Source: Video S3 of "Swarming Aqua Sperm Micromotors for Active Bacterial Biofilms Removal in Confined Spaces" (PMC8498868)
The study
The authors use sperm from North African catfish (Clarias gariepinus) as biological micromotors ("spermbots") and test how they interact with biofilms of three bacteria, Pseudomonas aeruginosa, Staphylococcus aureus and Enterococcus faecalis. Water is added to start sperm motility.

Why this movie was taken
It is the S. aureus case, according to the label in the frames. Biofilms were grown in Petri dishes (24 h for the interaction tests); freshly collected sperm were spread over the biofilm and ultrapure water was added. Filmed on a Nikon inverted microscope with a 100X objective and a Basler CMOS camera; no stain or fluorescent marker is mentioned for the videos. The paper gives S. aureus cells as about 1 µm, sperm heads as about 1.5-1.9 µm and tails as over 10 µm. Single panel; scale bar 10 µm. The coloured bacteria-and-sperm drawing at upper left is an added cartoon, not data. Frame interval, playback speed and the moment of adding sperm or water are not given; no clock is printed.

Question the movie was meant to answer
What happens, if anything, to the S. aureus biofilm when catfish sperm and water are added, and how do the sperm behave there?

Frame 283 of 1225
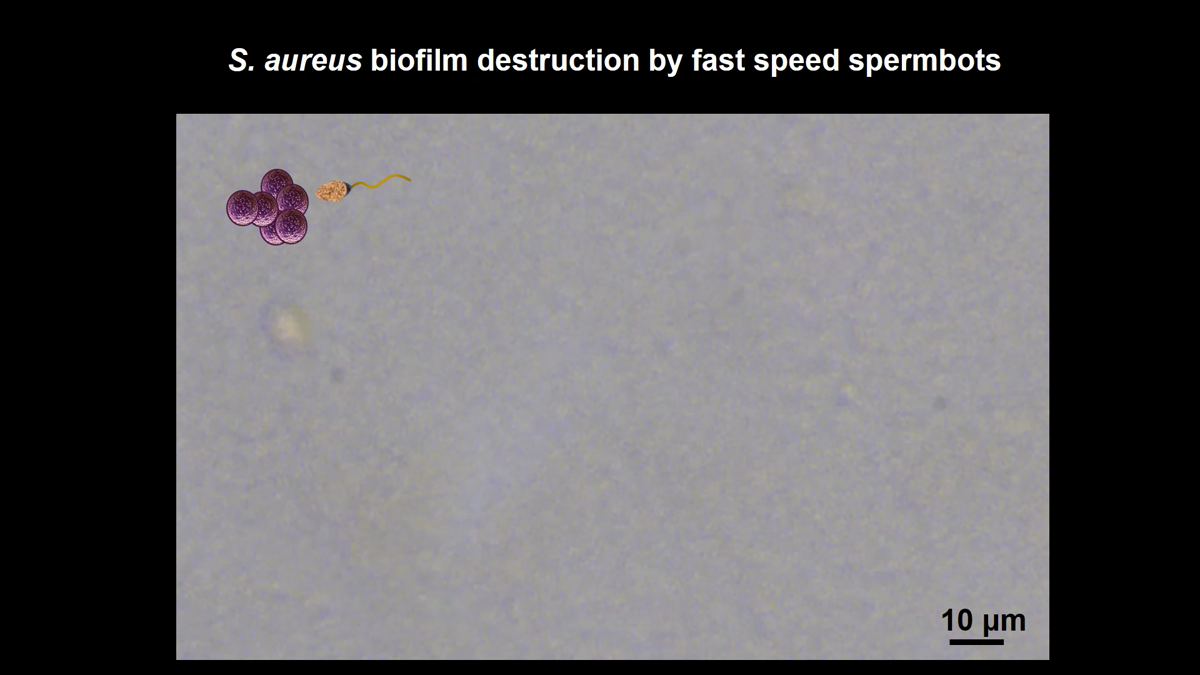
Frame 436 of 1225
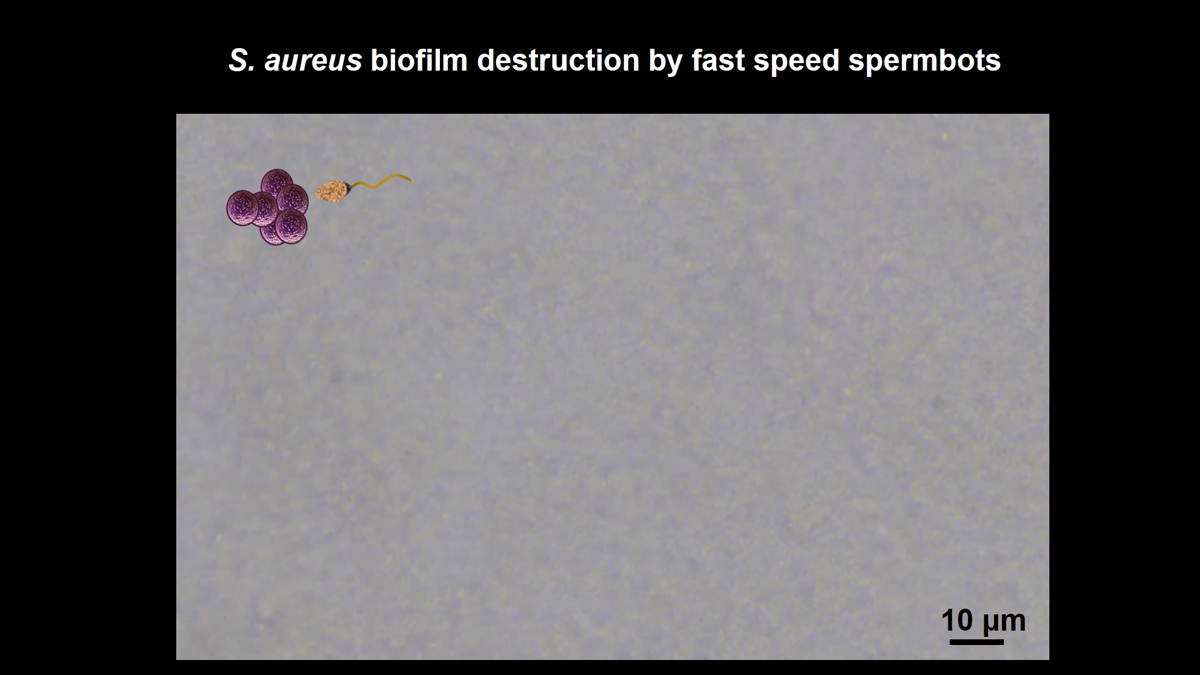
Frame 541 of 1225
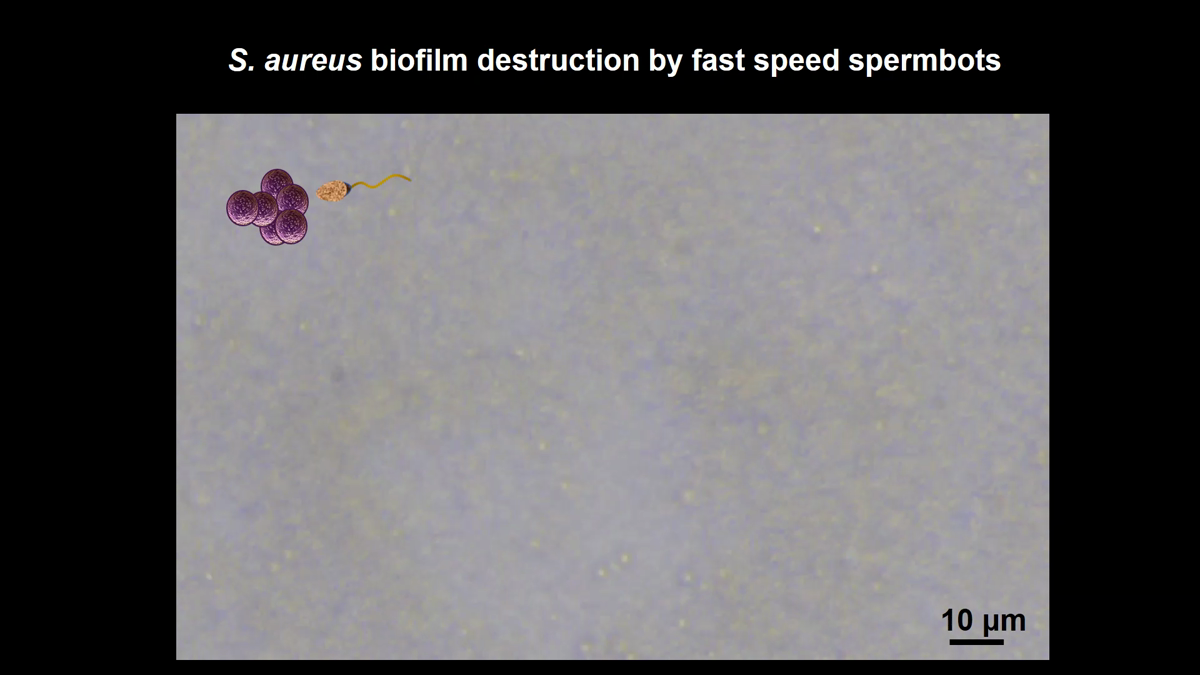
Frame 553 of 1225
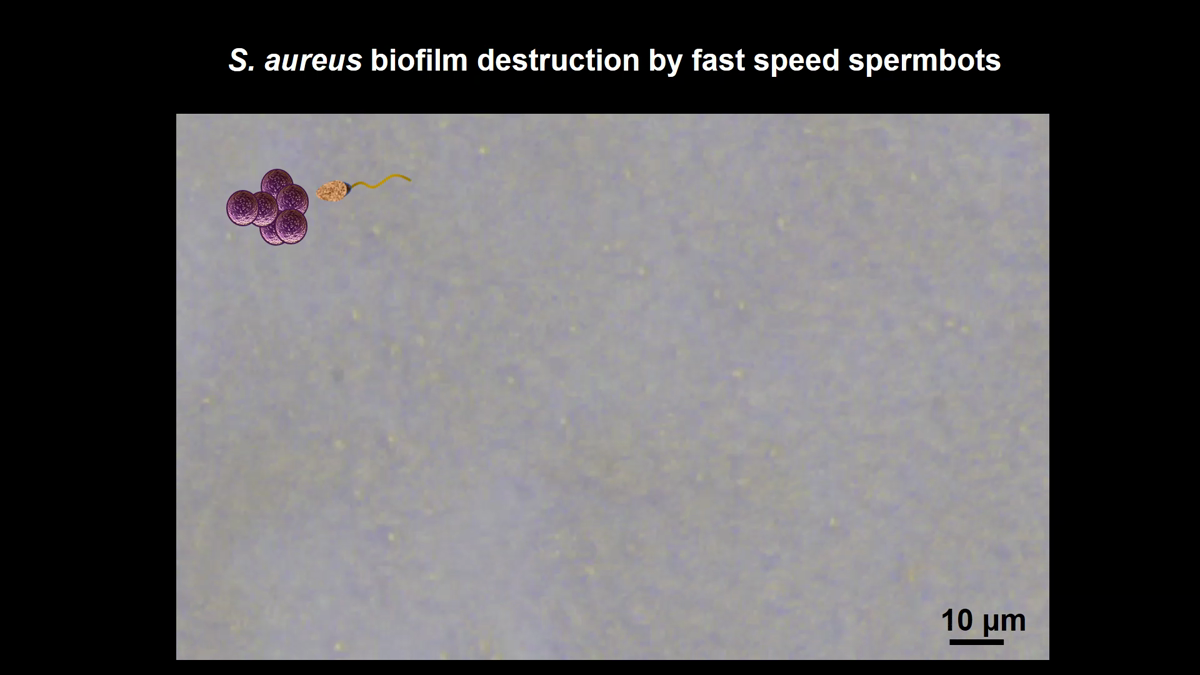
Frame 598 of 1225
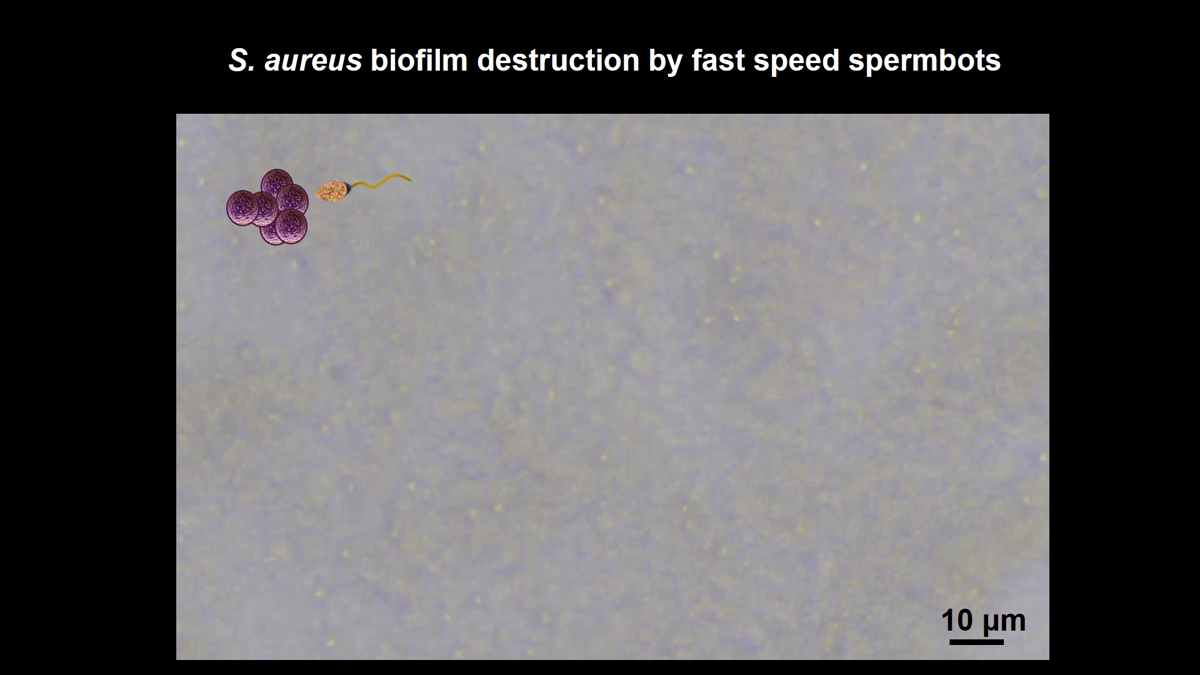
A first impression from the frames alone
Loss of the stable grain starts on the tract side and reaches the far side before the view slides. From the notes' measurements: the grain keeps most of its pattern over nine frames until about frame 385, begins to scramble near frame 400 on the old tract's side, and has lost its pattern by about frame 460 with little sliding. Inference: this order could be a front of sperm arrival or activation, water softening the matrix, or weakening that spreads from the earlier breach. A tilted focus change could also give a side-to-side order, and video compression can hold faint texture artificially still, so the first stable grain may not be biofilm at all.

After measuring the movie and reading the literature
Biofilm texture is scrambled by moving patches
In the one S. aureus movie the fine texture is not lost as a spreading front: separate moving patches, often tens of micrometres long, scramble it, most places go still again in a new arrangement, and the patches become more numerous until the whole view slides; what drives them was not seen.

No water-only or immotile-sperm movie exists, no sperm is resolved in the patches, and the frame rate is unknown, so the cause is untested. What follows is one S. aureus movie, with one movie each of two other species.

The first reader saw the fine grain of the layer lose its pattern between frames 385 and 462, starting on the side of an old tract. The loss is in the pixels: three-frame grain correlation falls from about 0.85 to about 0.65 after frame 400 and to zero by 463, with the left third scrambled first and most.

The form is different. The scrambling comes as separate streak-like patches entering from the top as well as the left. Their pattern moves about 2.4 um per frame, above time-shuffled data, though only 7 of 14 single tracks before frame 385 moved more than 15 um and none could be followed later. Of the area scrambled in 400-430, 88% was still again at some point by 454. The new texture is unlike the old: correlation near zero in 30 of 30 overlapping windows, and with local shifts allowed no better than an unrelated frame in 4 of 4. Patches were present from about frame 20, where the bright tract forms; near 400 their share of the field rises from a few percent to about 20%. The last step, 457-466, is mostly the view sliding.

Compression makes the layer look stiller than it is: keyframes lower correlation everywhere to 0.5-0.6, and the quiet texture itself fades within about 100 frames. Patches still change more than a keyframe refresh does. Sharpness correlates weakly with the loss but hardly changes.

Moving patches recur in the P. aeruginosa movie and in the E. faecalis movie, except that the early E. faecalis stretch does not pass the motion test. Sperm in water show no travelling pattern in 2 of 2 stretches, a weak negative.

The best reading, inferred, is that activated sperm or flow they drive rearrange a packed layer locally, and rising numbers of such events mobilise it. The layer may be loose cells or dense milt, and water streaming is not excluded. Endpoint images and counts favour motility.

The paper states only that sperm entered and disrupted the films in about 30 s. Nearest is PMC9273218, transient pores dug by bacilli in S. aureus biofilm. New here are the return to stillness in a new arrangement and the build-up of patches.

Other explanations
A. One spreading front (water softening, or weakening spreading from the breach): for, left third first; against, streaks from the top, patches long before 385, left third still again by 445-448. 7%.
B. Codec noise held and refreshed: for, keyframe dips and decay of quiet texture; against, patches change more than a keyframe refresh, move coherently, and undisturbed texture survives keyframes (0.24-0.29 at 24 frames, against 0.27-0.36 without one). Earlier compression of the source cannot be excluded and could inflate both the stillness and the new-pattern result. 10% as whole cause.
C. Tilted focus change: for, rho 0.37-0.45 with sharpness; against, near-constant contrast and moving, recovering patches. 3%.
D. Dense milt or loose cells, not intact biofilm: undiluted sperm is put on the film before water, and the decay of quiet texture suits loose particles. The water-only-sperm movie lacks streaks, a weak point against milt. 40-50%; it changes the layer, not the agitators, so it overlaps with the best explanation.
E. Water streaming without swimmers: for, patches share a mean direction; against, varied orientation. 20%.
F. Out-of-focus objects only overlaying the grain: against, old texture does not return, even shifted. 5%.
G. View sliding: explains 457-466, not 400-454.

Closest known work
PMC9273218 (passages opened): bacilli swimming in S. aureus biofilm dig transient pores or tunnels, crediting Houry et al. 2012 (not found in search; not read), and it cites the catfish-sperm paper as larger swimmers. Same: swimmers making local transient tracks in a biofilm of the same species. Different: swimmer, scale, timing. Left as new: patchwise scrambling with return to stillness in a new arrangement, and accumulation of patches to the whole field. PMC8498868 (opened): same data and general claim, no dynamics. PMC12851625 (opening only): speckle decorrelation maps of bacterial activity; same kind of method, other question. Other hits of searches 20-23, 28, 29 and 35 were read only as titles and openings.

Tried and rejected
Single left-to-right front: rejected. Sharpness or keyframes as sole cause: rejected, though both contribute or correlate. Return of the old texture, in place or shifted by up to 2.2 um: not found. Loss before sliding: rejected for the final step. Single-patch tracking: 7 of 14 early tracks moved more than 15 um, 0 usable after 385. Early stretch of s004 does not pass the motion test. Failed runs: a check (memory), a check (no output).

